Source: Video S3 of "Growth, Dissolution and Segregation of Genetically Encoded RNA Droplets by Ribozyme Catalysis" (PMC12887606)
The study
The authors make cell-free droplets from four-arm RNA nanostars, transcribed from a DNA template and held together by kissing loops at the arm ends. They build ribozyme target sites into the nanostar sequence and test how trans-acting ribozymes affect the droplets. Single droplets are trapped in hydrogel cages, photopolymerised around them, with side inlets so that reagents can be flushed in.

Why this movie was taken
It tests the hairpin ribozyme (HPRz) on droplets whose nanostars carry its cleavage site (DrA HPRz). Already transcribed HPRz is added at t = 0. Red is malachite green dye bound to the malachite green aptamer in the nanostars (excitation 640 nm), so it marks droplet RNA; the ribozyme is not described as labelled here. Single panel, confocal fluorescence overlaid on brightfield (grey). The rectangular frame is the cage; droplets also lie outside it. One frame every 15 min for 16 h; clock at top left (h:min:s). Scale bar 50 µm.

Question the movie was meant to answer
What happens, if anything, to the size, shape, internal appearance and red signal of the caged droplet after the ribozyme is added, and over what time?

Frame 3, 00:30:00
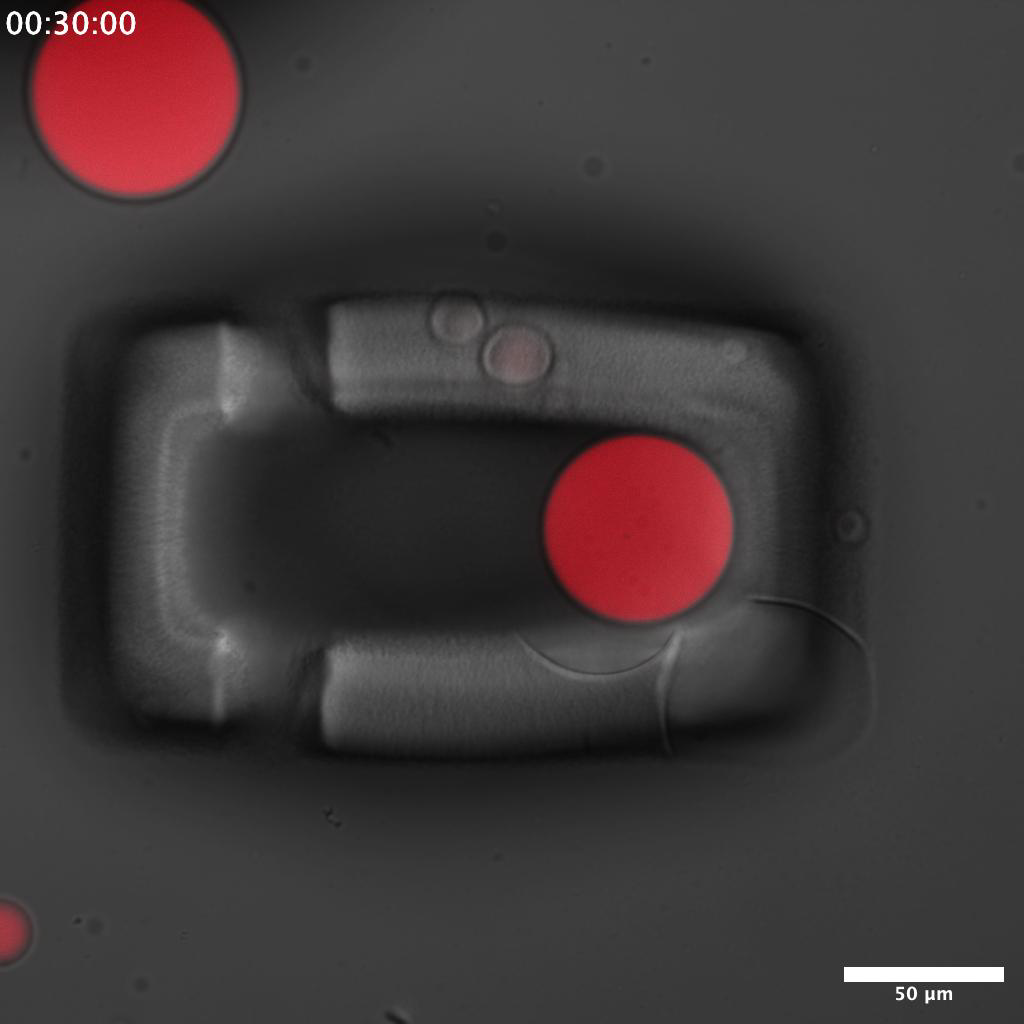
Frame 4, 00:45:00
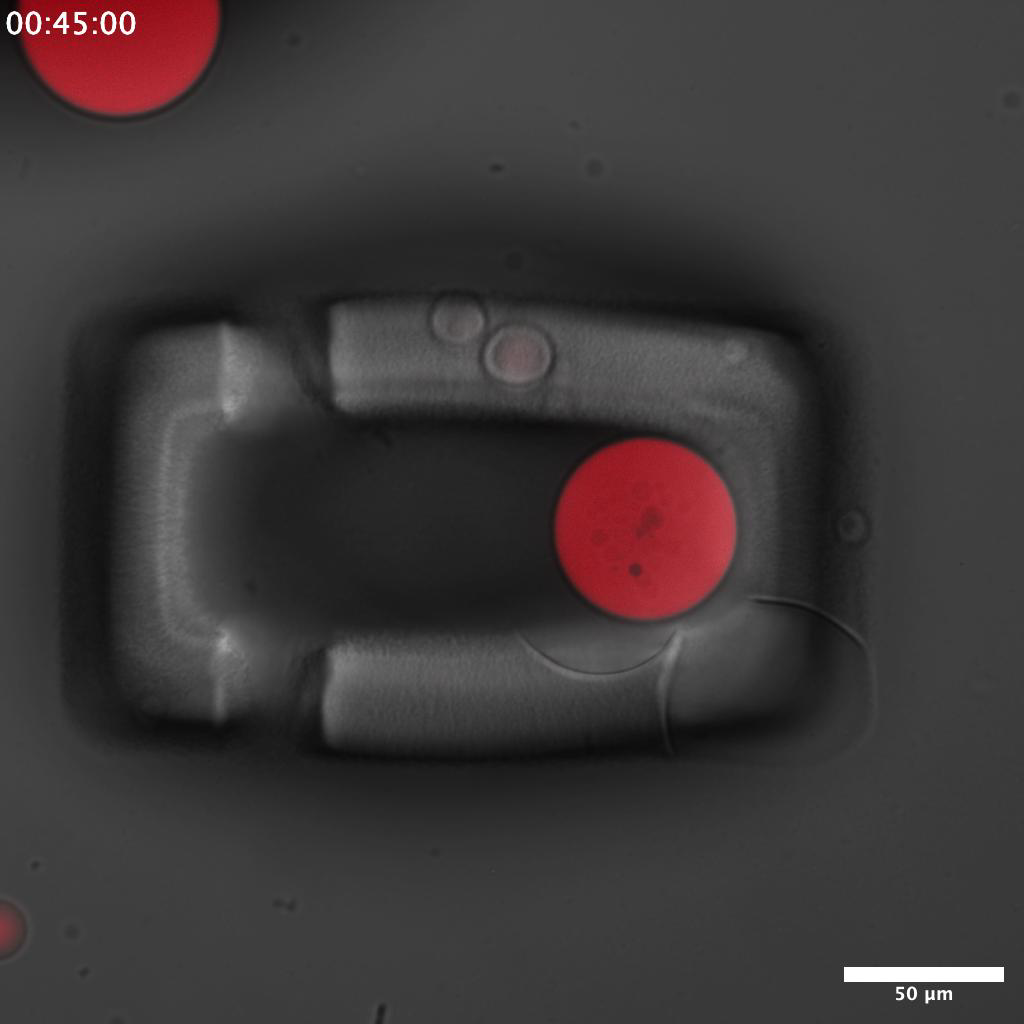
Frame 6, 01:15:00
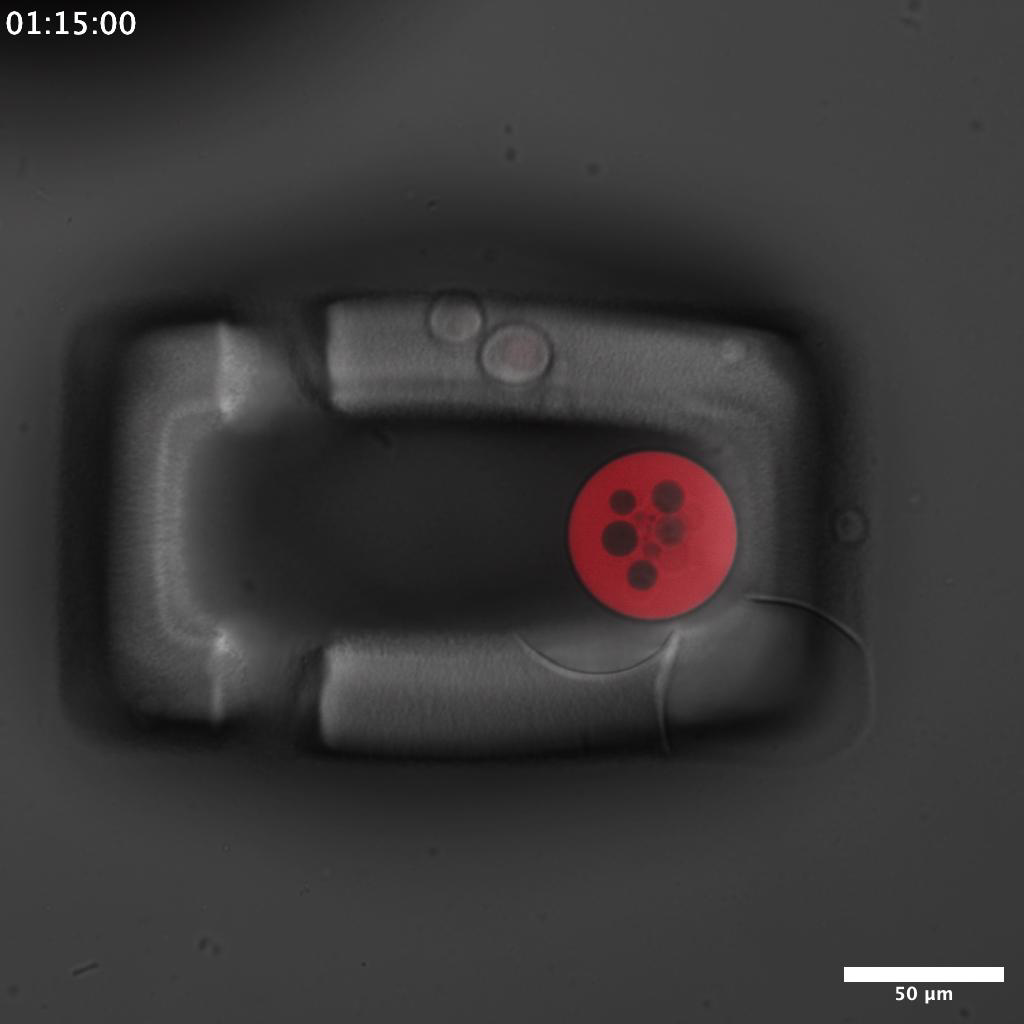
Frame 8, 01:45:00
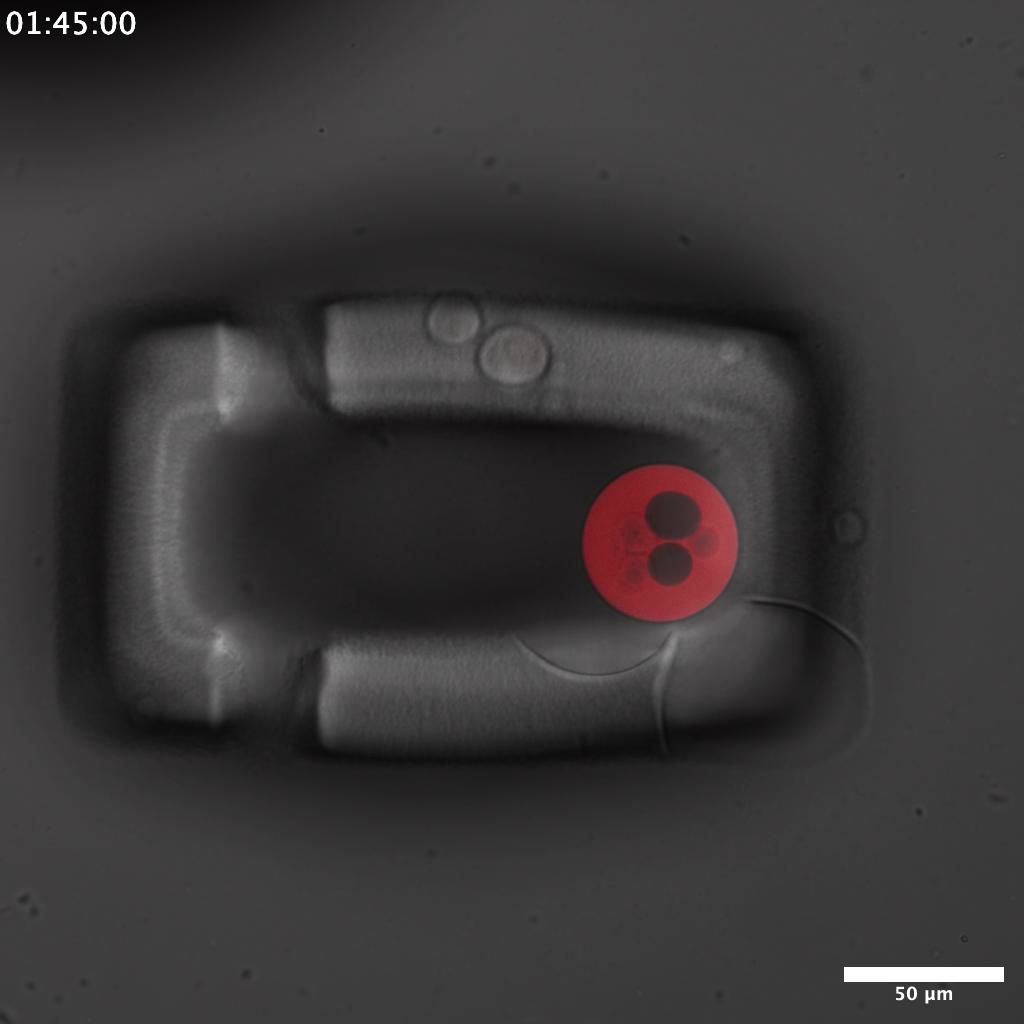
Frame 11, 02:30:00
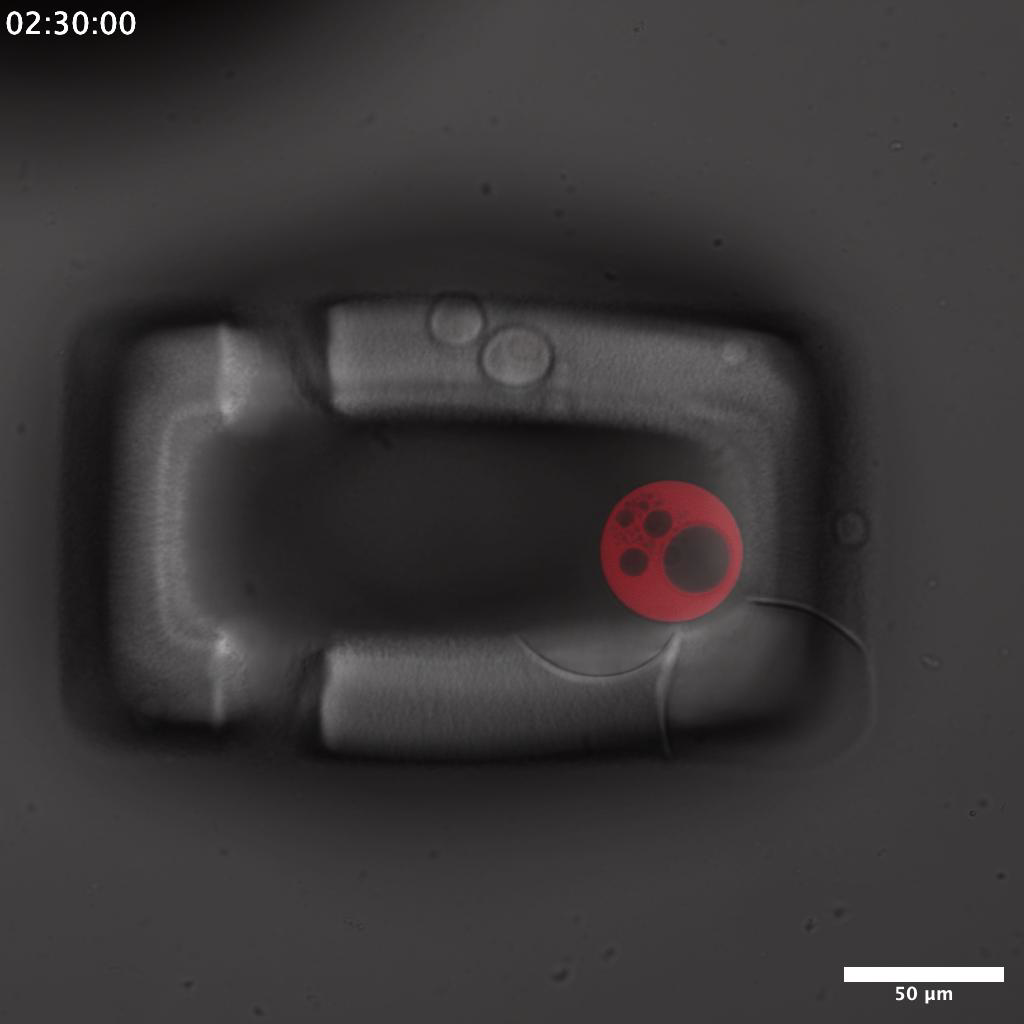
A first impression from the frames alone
Cutting hollows the droplet from within: RNA-poor cavities open in the interior while a dense rind stays cavity-free. The frames show a uniform droplet at 00:30 except for faint specks, several round dark cavities by 00:45, and sharp cavities about 11 µm wide at 01:15, all below an unbroken outer layer. A ribozyme arriving from outside and cutting only at the surface should simply shrink the droplet. Inference: ribozyme enters and cuts throughout, fragments escape near the surface, and deeper ones build up until dilute liquid separates. Vacuoles are known in enzyme-cut DNA nanostar droplets (PMC10275875). Here the cutter is a trans-acting RNA that is itself able to rejoin ends.

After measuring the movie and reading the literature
Ribozyme-cut RNA droplet hollows out from inside
After a slow RNA-cutting ribozyme is added, this RNA droplet opens dilute cavities deep inside while its outer layer stays cavity-free for the first hour or so; the authors already report and plot the cavities, and similar ones are known in enzyme-cut DNA droplets.

The deciding test, ribozyme and cavities imaged in the same droplet, is missing, and the nearest evidence goes partly against the reader: in five droplets given fluorescent hairpin ribozyme, none shows a visible cavity in the published frames, and the ribozyme is strongest at the rim for hours.

The cavities themselves are real. This droplet is about 60 µm across and uniform for 30 min apart from a faint speck. At 45 min dark spots appear, none detected nearer than 12.7 µm to the surface. By 75 min the largest is 10.2 µm wide and the cavity-free rim about 8 µm. They are round, fuse, have refractive outlines and end as one 23 µm cavity in a thinning shell. The rim is temporary; from 150 min the main cavity lies near the surface. The initial depth preference rests on two detections and could arise by chance about 9% of the time.

Catalytic cutting looks necessary but not sufficient. Cavities occur in 5 of 5 droplets given unlabelled hairpin ribozyme or its template (main, S4, S5, two in Fig. S8), in 0 of 2 plotted buffer controls and in 0 of 3 inactive-ribozyme droplets at three time points. The hammerhead gives them in S6, where it cuts a linker, but not in S2, where the droplet melts.

The mechanism is inferred. Fragments escaping near the surface and accumulating deeper down is the best account, by analogy with DNA nanostar droplets, where internal restriction enzymes produce vacuoles swollen by trapped fragments. But even cutting throughout is not supported; the authors read their ribozyme images as surface-localised at first. A centre opening because the rim changes first remains possible, and S6 looks like that. S4 begins with specks that vanish before new cavities form elsewhere, so inherited inclusions are not the driver. S5's first specks are near its edge, against a general rind. Re-ligation is untested.

Novelty is low. The paper names transient vacuoles, cites this video, and plots the vacuole ratio of this droplet, peak about 0.56, against my 0.6. Vacuoles from cutting are known in DNA droplets, and vacuoles from mutation in the same RNA class. What is left is a tentative mismatch between cavity depth and ribozyme rim. Figures S7, S9 and S12 were not opened as images.

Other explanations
1) Rim changes first and a less-cut core opens by volume mismatch, about 20%. For: labelled ribozyme rims; S6 centre opens while the rim coarsens first. Against: main-movie cavities are round and fuse like liquid; S6 cuts only a linker, so it is a different system. 2) Growth of pre-existing inclusions, about 5%. For: S4 has specks at t = 0, about 20 µm deep. Against: they vanish by about 2 h and new cavities appear elsewhere from 2.25-2.5 h; none seen in the main movie at 0-15 min. 3) Buffer, salt or temperature change, about 5%: no cavities with buffer or inactive HPRz, though inactive HPRz was seen at three time points only, so brief cavities could be missed. 4) Focus, bleaching or dye artefact, about 1%: refractive outlines and coalescence. 5) Fragments act as a weakly interacting second component, as mutant nanostars do in PMC13680278: a version of the best account, not separable here, about 9% as the dominant cause.

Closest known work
PMC12887606 (source, opened): this very movie, vacuoles named and quantified; depth and mechanism not discussed in what I read. PMC10275875 (opened, parts read) is the nearest other work: restriction-enzyme-cut DNA nanostar droplets shrink from outside while certain larger ones vacuolate from internal enzymes, with trapped fragments swelling the vacuoles. It differs in DNA, protein enzyme and repeated popping over tens of minutes, against hours-long coalescence into a shell. PMC13680278 (opened, vacuole passages): same nanostar class, long-lived vacuoles from mutant nanostars, not cleavage. PMC10907372 and PMC10275638: search openings only. What is left as new: at most the mismatch between cavity depth and the ribozyme rim.

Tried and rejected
Focus, dye and bleaching artefact: rejected. Red fading as a measure of cutting: unusable. A lasting or universal cavity-free rind: rejected; it thins within about an hour in the main movie and S4, and cavities are near the edge in S5 and the S8 in-situ droplet. Size alone as cause: rejected, as large inactive-ribozyme and uncaged S1 droplets show none; nor does size obviously explain the 0 of 5 labelled droplets, whose plotted radii (about 20-35 µm) bracket the main droplet's 30 µm. Detections with a 1.6 µm gap in a check, also present in the S1 control, are edge artefacts and ignored. The caged S1 droplet is only about 28 µm and near the display ceiling, so it is a weak control alone.

